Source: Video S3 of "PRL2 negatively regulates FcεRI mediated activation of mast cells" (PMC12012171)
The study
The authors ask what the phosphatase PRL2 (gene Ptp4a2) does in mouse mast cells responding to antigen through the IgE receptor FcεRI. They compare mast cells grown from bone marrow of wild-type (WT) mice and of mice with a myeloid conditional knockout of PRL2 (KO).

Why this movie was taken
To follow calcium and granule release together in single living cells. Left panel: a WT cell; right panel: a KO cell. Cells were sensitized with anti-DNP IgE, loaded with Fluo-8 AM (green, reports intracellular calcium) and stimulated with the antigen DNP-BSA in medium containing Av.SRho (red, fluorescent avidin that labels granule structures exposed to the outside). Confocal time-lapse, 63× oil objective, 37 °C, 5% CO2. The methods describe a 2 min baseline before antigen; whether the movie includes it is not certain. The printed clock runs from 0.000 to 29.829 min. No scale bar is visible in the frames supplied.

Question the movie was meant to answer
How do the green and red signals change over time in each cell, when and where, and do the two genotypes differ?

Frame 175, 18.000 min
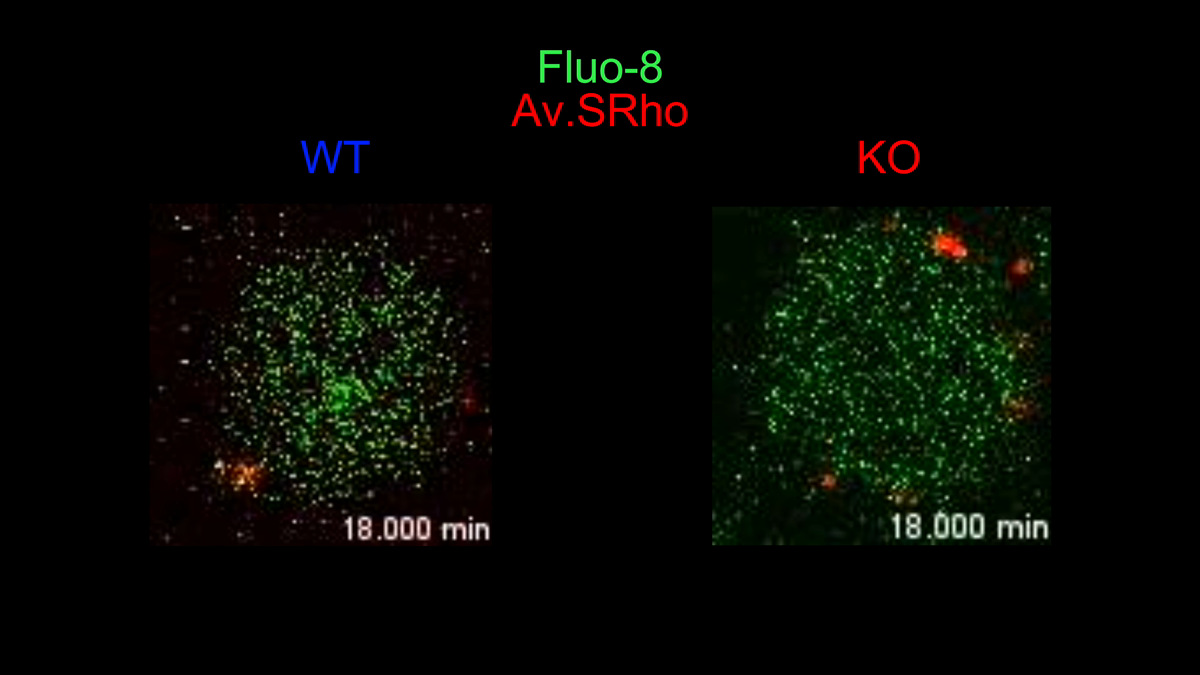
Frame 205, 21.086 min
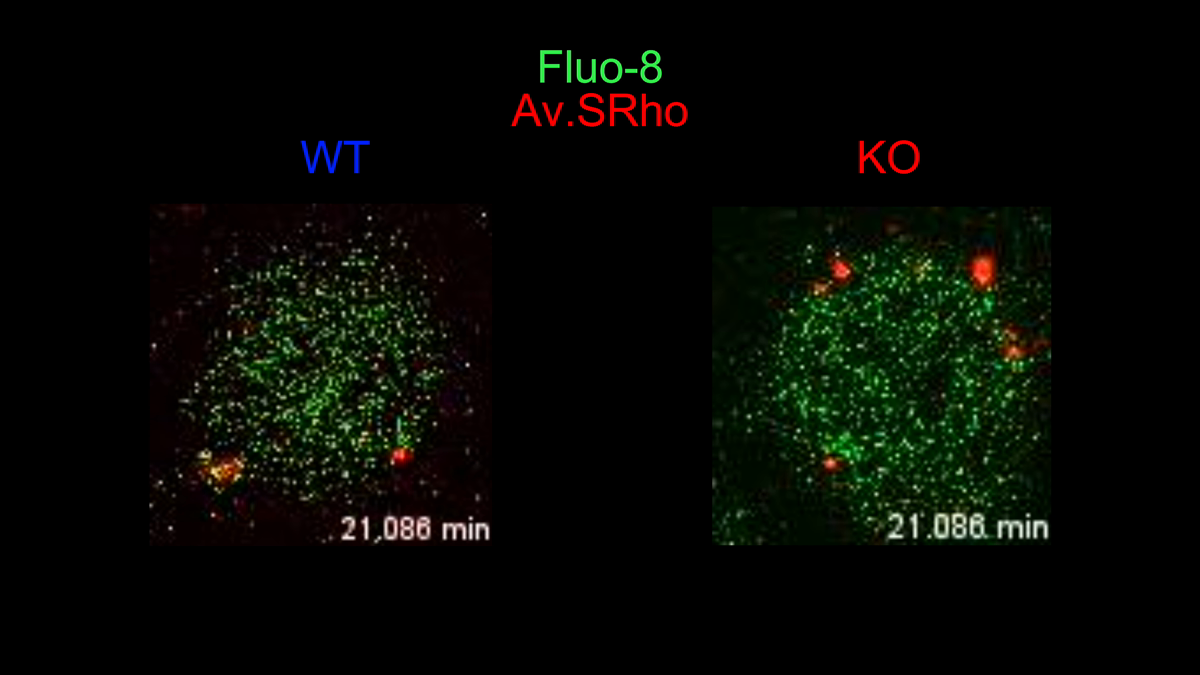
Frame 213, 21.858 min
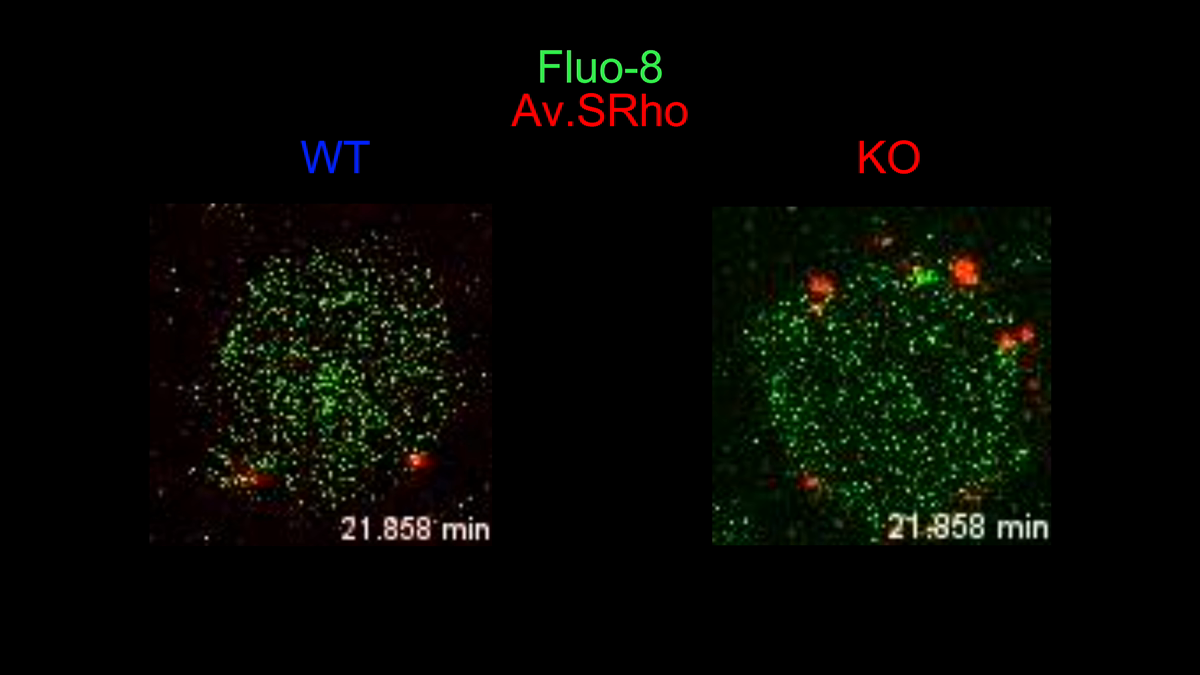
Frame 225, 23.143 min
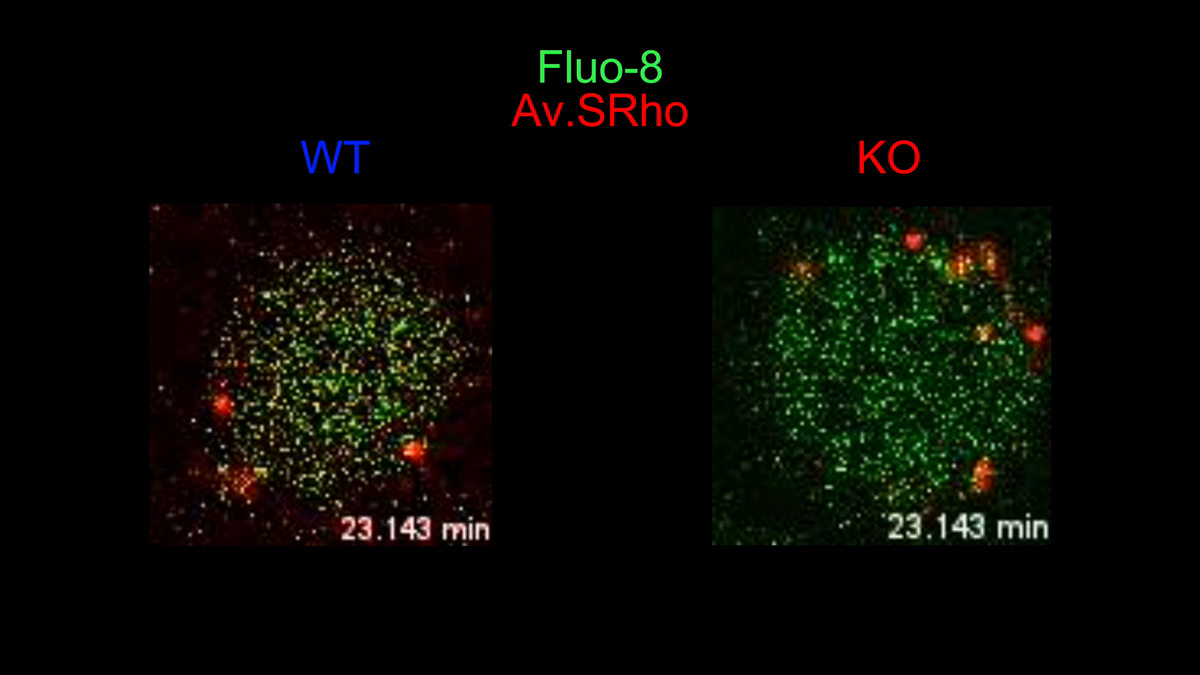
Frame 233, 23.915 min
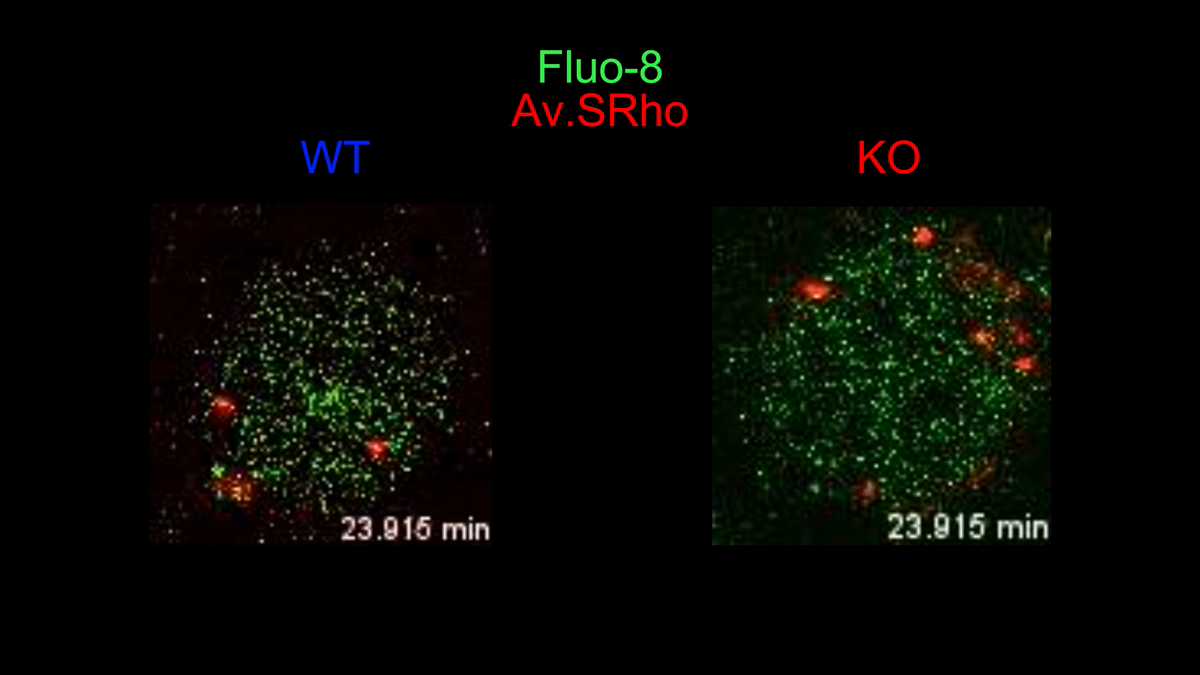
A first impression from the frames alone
Short-lived Fluo-8 patches recur next to exposed granule sites. Frames: compact Fluo-8 patches lie beside Av.SRho spots several times: near the upper-edge pair at 20.315 min, beside the lower spot at 21.086, near the upper-edge spot at 21.858 and beside the lower-flank spot at 22.886 min, soon after that spot became bright. They last about one time point. Knowledge: calcium near open Orai channels can drive local fusion. Inference: local calcium might set where or when granules fuse while bulk calcium stays flat, which would be missed by whole-cell traces. A counterexample is a patch on the bare left flank at 24.686 min with no Av.SRho, and the image is noisy. Dye trapped in organelles, a thin process or bleed-through could look the same.

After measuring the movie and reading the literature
Green calcium-dye patches beside exposed mast-cell granules
In one knockout mast cell a single green calcium-dye spot near released granules is real and lasts about three minutes, but the other spots barely exceed image noise and give no evidence that local calcium decides where granules are released.

First, what could not be tested: whether local calcium causes granule release. That needs raw channels, faster imaging, a targeted sensor and more cells; this is one KO cell in a compressed display movie. The two tests that could be run on the idea, patch-to-site proximity and timing around site births, did not support it for strong patches.

Mast cells need a calcium rise to release granules. The first reader saw short green patches beside red, exposed granules in the PRL2-knockout cell. The movie has 117 distinct images, 15 s apart, each mostly bright speckle. In random margin discs the brightest spot reaches Z 2.8 one time in ten and 3.7 one in a hundred.

Of four sightings, the two at the upper edge (20.3, 21.9 min) are one compact body, followed from 20.06 to 23.14 min with Z up to 6.9. Running the same tracker elsewhere, none of 110 late tracks far from sites and none of 40 near sites stayed as bright, so it is real. But it lasts 3 min, not one image, first lies 24-45 pixels from the nearest site, and 12 of 85 tracks from the first five minutes match it, before any granule was exposed. It turns partly yellow about 21.1 min. The lower spot (Z 3.1-3.5, three images) is marginal; the flank patch (Z 2.8) is within noise. A Z 4.0 patch sits on bare membrane.

Rotating KO patches around the cell leaves a weak excess of modest peaks near sites (0.40 against 0.32, p 0.012 uncorrected) and none for the strongest (0.33 against 0.33, n=27). Against my reading, the weak excess survives without the upper body, and WT has a borderline one (p 0.049). Average green near KO sites is about 3% higher, while in WT it is lower. Around 27 site births, some re-detections, green does not rise.

My reading: noise or weak signal for two sightings, and one dye-bright body, probably an organelle, granule or fold; its identity is inferred. Bleed-through does not explain it while it was distant from red, though it affects the closest pixels. A granule opening before avidin enters is possible for this single case.

The paper's Figs 2, 3 and 4 and the supplement text give whole-cell calcium and exposed-granule timing, not local calcium. The nearest paper opened shows granule-derived local calcium driving exocytosis in acinar cells; a mast cell precedent by title could not be opened. Nothing new is established.

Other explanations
1. Local calcium microdomain that sets fusion sites (about 5%). For: weak near-site excess; green precedes yellow in the upper body; open Orai channels can raise calcium locally (established knowledge). Against: a 3 min body tens of pixels from the nearest site is not an Orai nanodomain; no event-locked rise; a Z 4.0 patch at 24.686 min has no site. Mechanism untested.
2. Granule that lights up on opening, as trapped dye meets outside calcium and neutral pH, then takes up avidin (about 7%, 1 body). For: ordinary colour first, yellow about a minute later. Against: red falls again after 21.6 min; the red site born at 22.11 min (y40 x193) is a separate spot.
3. Bleed-through or halo (important within about 10 px, mainly in WT; about 10% overall). For: green rises about 0.19 per unit red in KO; the WT excess weakens beyond 10 px. Against for the upper body: bright while its red excess was negative and 24-35 px from sites.
4. Drift, rotation or focus change bringing a ruffle, process or older exposed granule into the plane. For: frame-to-frame jitter up to 14-18 px, near the measurement cap. Cannot be excluded with one plane.

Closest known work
Nearest opened: PMC10977991 (passages read): in pancreatic acinar cells, calcium released from granules drives exocytosis close by; same idea, other cell type, with targeted sensors. PMC5681557 (opened): granule-granule fusion in mast cells, relevant to clustered sites; passages read report no local calcium at sites. PMC8939832 (opened): granule transport to the mast cell periphery; no local calcium in passages read. Not opened: PMC3434823 (Cohen 2012; title in the reference list of PMC8939832; not in the open collection), by title linking mast cell granule exocytosis to calcium wave initiation, so probably the closest; details unchecked. PMC8113648 (abstract only): Orai/IP3-receptor microdomains in T cells. What is left as new: nothing established; one unexplained body in one cell.

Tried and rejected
Random-area test: p 0.001-0.02 at most modest thresholds in KO, and in WT Z>3 within 20 px 0.31-0.35 versus 0.11-0.12; it treats correlated frames as independent and includes halo, so the rotation test was preferred. Same-tracker null, run on recheck: supports persistence of the upper body, but shows that early seeds match it in 12 of 85 and that its starting colour is ordinary. Event-locked average in WT: 6 births, too few. Could not be run: single-channel raw data, true bleed-through calibration, faster imaging, a granule- or membrane-targeted sensor, other KO cells with Av.SRho; the mechanism needs these. Positive check: the detector finds the upper body at Z 6-7 and the 24.686 min patch at Z 4.0. First script ran out of memory and was redone. Tracking before 19.5 min jumped onto the red pair and is not used.

